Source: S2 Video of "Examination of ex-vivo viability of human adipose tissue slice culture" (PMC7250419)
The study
The authors cut subcutaneous adipose tissue from surgical patients into slices about 500 µm thick, keep them on membrane inserts at an air-liquid interface, and test the state of the adipocytes, stroma cells and macrophages by histology, immunofluorescence, insulin stimulation and live imaging.

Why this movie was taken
It is part of the live imaging, here of a slice on day 0, directly after preparation, in basic medium without serum, under confocal laser illumination. Calcein (green) reports living, metabolically active cells: Calcein-AM enters cells and becomes fluorescent when intracellular esterases cleave it. Propidium iodide (PI, red) reports apoptosis/necrosis. Single panel, 5 frames; the printed clock runs from 0 to 240 min (about 60 min per frame if evenly spaced). White arrows mark two positions; the video caption does not explain them. The donor, body site and scale are not stated.

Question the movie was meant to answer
How do the calcein and PI signals in the cells of a fresh slice behave over hours of imaging with laser exposure, and where?

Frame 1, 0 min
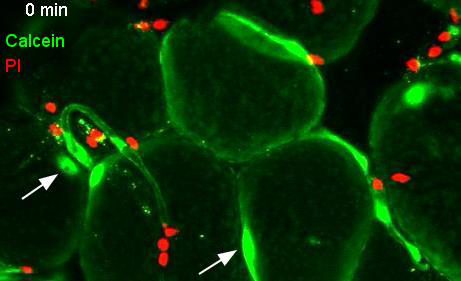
In this slice of human fat, adipocytes are packed against one another with stromal and vascular cells squeezed between them. Each adipocyte holds one huge lipid droplet that pushes its cytoplasm into a thin shell, so calcein, a water-soluble dye kept in by an intact membrane, outlines the cells and leaves their centres dark. The brighter spindle-shaped swellings along these borders are thicker cytoplasm, either around an adipocyte's flattened nucleus or in a stromal cell lying against it; shape alone cannot decide. A hairpin-shaped strand with paired walls and elongated calcein-filled bodies is probably a capillary.

PI enters only cells whose membrane has failed and binds their nucleic acids, so it marks death without separating apoptosis from necrosis. The experiment asks whether living cells keep calcein and exclude PI through hours of culture and repeated laser exposure.

At the start, the tissue is mixed: most adipocyte rims retain calcein, while about twenty compact PI-positive nuclei lie between adipocytes and along the probable capillary. These cells were already permeable, probably from cutting, though surgery or loss of blood flow could contribute. Many are probably stromal or vascular, but a dead adipocyte's nucleus would also sit at the border. The arrows mark two calcein-retaining cell bodies, one rounded beside the strand and one spindle-shaped between adipocytes.

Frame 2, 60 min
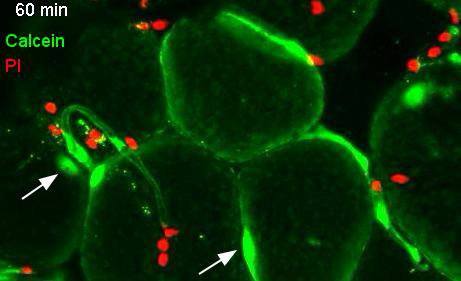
Over this first hour the living cells keep their membranes sealed: adipocyte rims, the spindle-shaped bodies between them and the paired walls of the probable capillary all still hold calcein, and I find no nucleus that has newly taken up PI. The PI-positive nuclei are the same ones in nearly the same places, so the deaths seen at the start have not spread to living neighbours. Even the calcein-filled body right beside a PI-positive nucleus on the right-hand adipocyte border stays bright. This fits injury that came before imaging, probably during cutting, rather than rapid laser damage, although slower damage could still appear later.

The arrowed rounded cell beside the strand looks somewhat dimmer and softer, while the strand's own cell bodies stay bright. It may be starting to leak dye, but a slight focus change could do the same, and it has not admitted PI. The arrowed spindle-shaped cell remains strongly calcein-positive.

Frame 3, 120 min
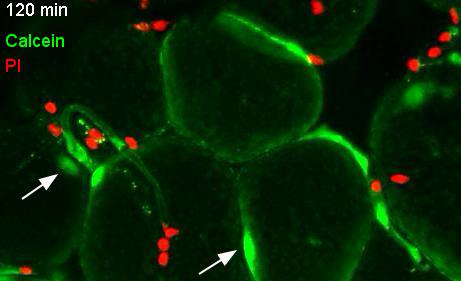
Through the second hour the living cells still exclude PI, but calcein falls across most of the slice. The upper central adipocyte's rim loses about a fifth to a third of its signal and the right-hand adipocyte's rim about a quarter. The arrowed rounded cell drops by about 30%, and the large rounded body against the right-hand adipocyte by more than a third. The probable capillary's walls and cell bodies weaken by roughly a fifth to a quarter. The upper right-hand spindle-shaped cell hardly changes and the arrowed spindle-shaped cell remains strong, though display saturation could hide a modest loss there.

A ruptured membrane should let calcein out and PI into the nucleus, yet the loss is partial and no new PI-positive nucleus appears. Slow export from living cells, laser bleaching or early stress leakage is therefore likelier than outright death. Calcein is a known substrate of MRP export pumps (PMC3341370), and stained corneas lose much of it within a day in 37 °C culture but little when kept cold in a storage medium (PMC5627903). The unevenness argues against uniform bleaching alone, and most of the original PI-positive nuclei stay in place and about as bright, which argues against a whole-field focus loss. Death still has not visibly spread.

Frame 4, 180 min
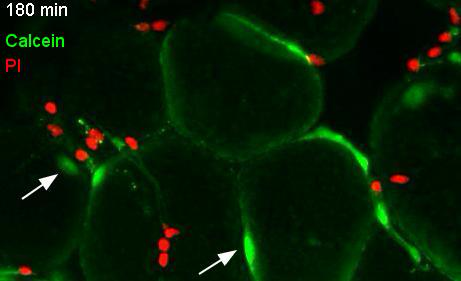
Between 120 and 180 min a living cell in the hairpin strand dies: its elongated body loses nearly all its calcein, and a compact PI-positive nucleus appears where that body lay. The membrane has failed, letting calcein out and PI in, though hourly frames cannot time the rupture or separate apoptosis from necrosis. The hairpin's left wall and its bend empty over the same interval but gain only this one nucleus, so much of that stretch may be the thin cytoplasm of this one cell. The other limb, with its own small cell body, keeps about two thirds of its calcein, so the loop contains at least one separate cell. That is compatible with a capillary built from several endothelial cells, some of which outlast others.

The strand's fading at 120 min may have been early stress in this cell. Its position among nuclei that were already PI-positive suggests delayed cutting injury, with laser stress a possible contributor.

Death stays local. The arrowed rounded cell still excludes PI although it has lost a further quarter or so of its calcein. The other arrowed cell and the right-hand spindle-shaped bodies stay bright. Most adipocyte rims lose another quarter to a third without any new nucleus turning PI-positive, so this wider fading still looks like dye loss or bleaching in cells whose membranes hold.

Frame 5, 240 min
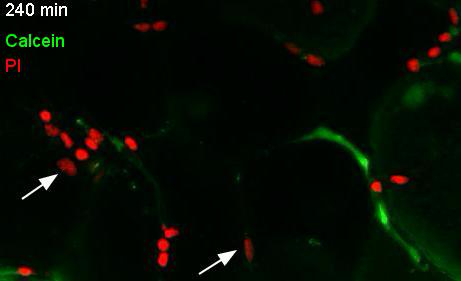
Death now spreads abruptly. Both arrowed cells, which still held calcein at 180 min, have lost it and admitted PI. The bright body beside the rounded one empties too, leaving what is probably a faint PI-positive nucleus. Another PI-positive nucleus appears along the hairpin's left wall, which had already emptied an hour ago; it is probably a second cell of the strand, which supports a multicellular capillary, although the nuclei there shift slightly and one could have come into focus.

The upper central adipocyte loses calcein around its whole rim as one PI-positive nucleus appears in its bright swelling. The faint calcein haze over its droplet falls to the level of the spaces between cells. One continuous cytoplasmic shell draining through a failed membrane would do this, so that swelling was probably the adipocyte's own nuclear region. The two adipocytes below it drain as well, and the arrowed spindle-shaped cell with its adjoining rim fits the same reading.

The right-hand spindle-shaped bodies keep most of their calcein and the right-hand adipocyte rim about two thirds, with PI still excluded, and the older dead nuclei near the right-hand spindles and in the lower tissue stay bright. Those facts argue against focus loss or bleaching alone, although dead nuclei along the upper edge have faded, so either may contribute there. The earlier dimming may have been sublethal stress. Accumulated laser damage is plausible, but without an unilluminated comparison, delayed cutting injury or culture stress remains possible.

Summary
Human fat packs adipocytes, each a thin cytoplasmic shell around one lipid droplet, against stromal and probable vascular cells. Calcein stays in cells with intact membranes; PI enters when membranes fail. At 0 min most adipocyte rims hold calcein, while about twenty nuclei between them are already PI-positive, probably from cutting. No new PI-positive nucleus appears through 120 min, although calcein falls unevenly across most of the slice after 60 min. Between 120 and 180 min the hairpin's left wall and bend empty and gain one PI-positive nucleus, while its other limb keeps about two thirds of its calcein. By 240 min both arrowed cells and the upper central adipocyte's nuclear swelling have become PI-positive, as has a further nucleus along the hairpin's left wall and, faintly, the bright body beside the left arrowed cell. Most central and left-hand rims have emptied. The partial survival and the second nucleus make a multicellular capillary plausible. The right-hand spindle-shaped cells and adjoining right-hand adipocyte rim survive, though dimmer.

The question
The movie answers this partly. Calcein persists through 60 min, fades unevenly by 120 min, fails in part of the hairpin by 180 min, and disappears from most central and left-hand cells by 240 min. PI first marks nuclei between adipocytes and beside the hairpin, which mostly stay put. New PI appears in the hairpin at 180 min, then there again, in both arrowed cells, at the upper adipocyte's border and faintly in the body beside the left arrow at 240 min. Comparing 180 with 240 min shows the main change best. The cause stays open: one field, hourly sampling and no unilluminated control cannot separate laser damage from cutting or serum-free culture stress, or apoptosis from necrosis. In the paper's other movie, a serum-free day-7 slice, calcein mostly rises and almost no new PI appears, so imaging need not always end in such loss; its timing and laser dose are not given in its caption, so it is not a matched control.

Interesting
First, the upper adipocyte's rim and droplet haze empty as one nucleus admits PI in its swelling, suggesting one membrane failure drains the whole shell. I am fairly confident; lipid and perilipin staining with faster three-dimensional imaging would test it.

Second, calcein and PI do not change together. The hairpin's left wall is empty at 180 min, but its second PI-positive nucleus appears only by 240 min; the large rounded right-hand body loses more than a third of its calcein by 120 min yet never admits PI. Cells may pass through a leaky or stressed stage, some without dying. Confidence is low to moderate, because bleaching and MRP-type dye export (PMC3341370) also dim calcein, and a small tissue shift could bring a nucleus into focus. Minute-scale imaging with a caspase reporter and transporter inhibitors would help.

Third, the upper right-hand spindle-shaped cell keeps calcein while the upper and lower central adipocyte rims beside it empty. It is probably a separate stromal or vascular cell with greater tolerance, or simply less damaged. I am fairly sure of separateness, unsure of tolerance; PDGFRα, CD31 and perilipin staining after imaging, with varied laser doses, could test both.

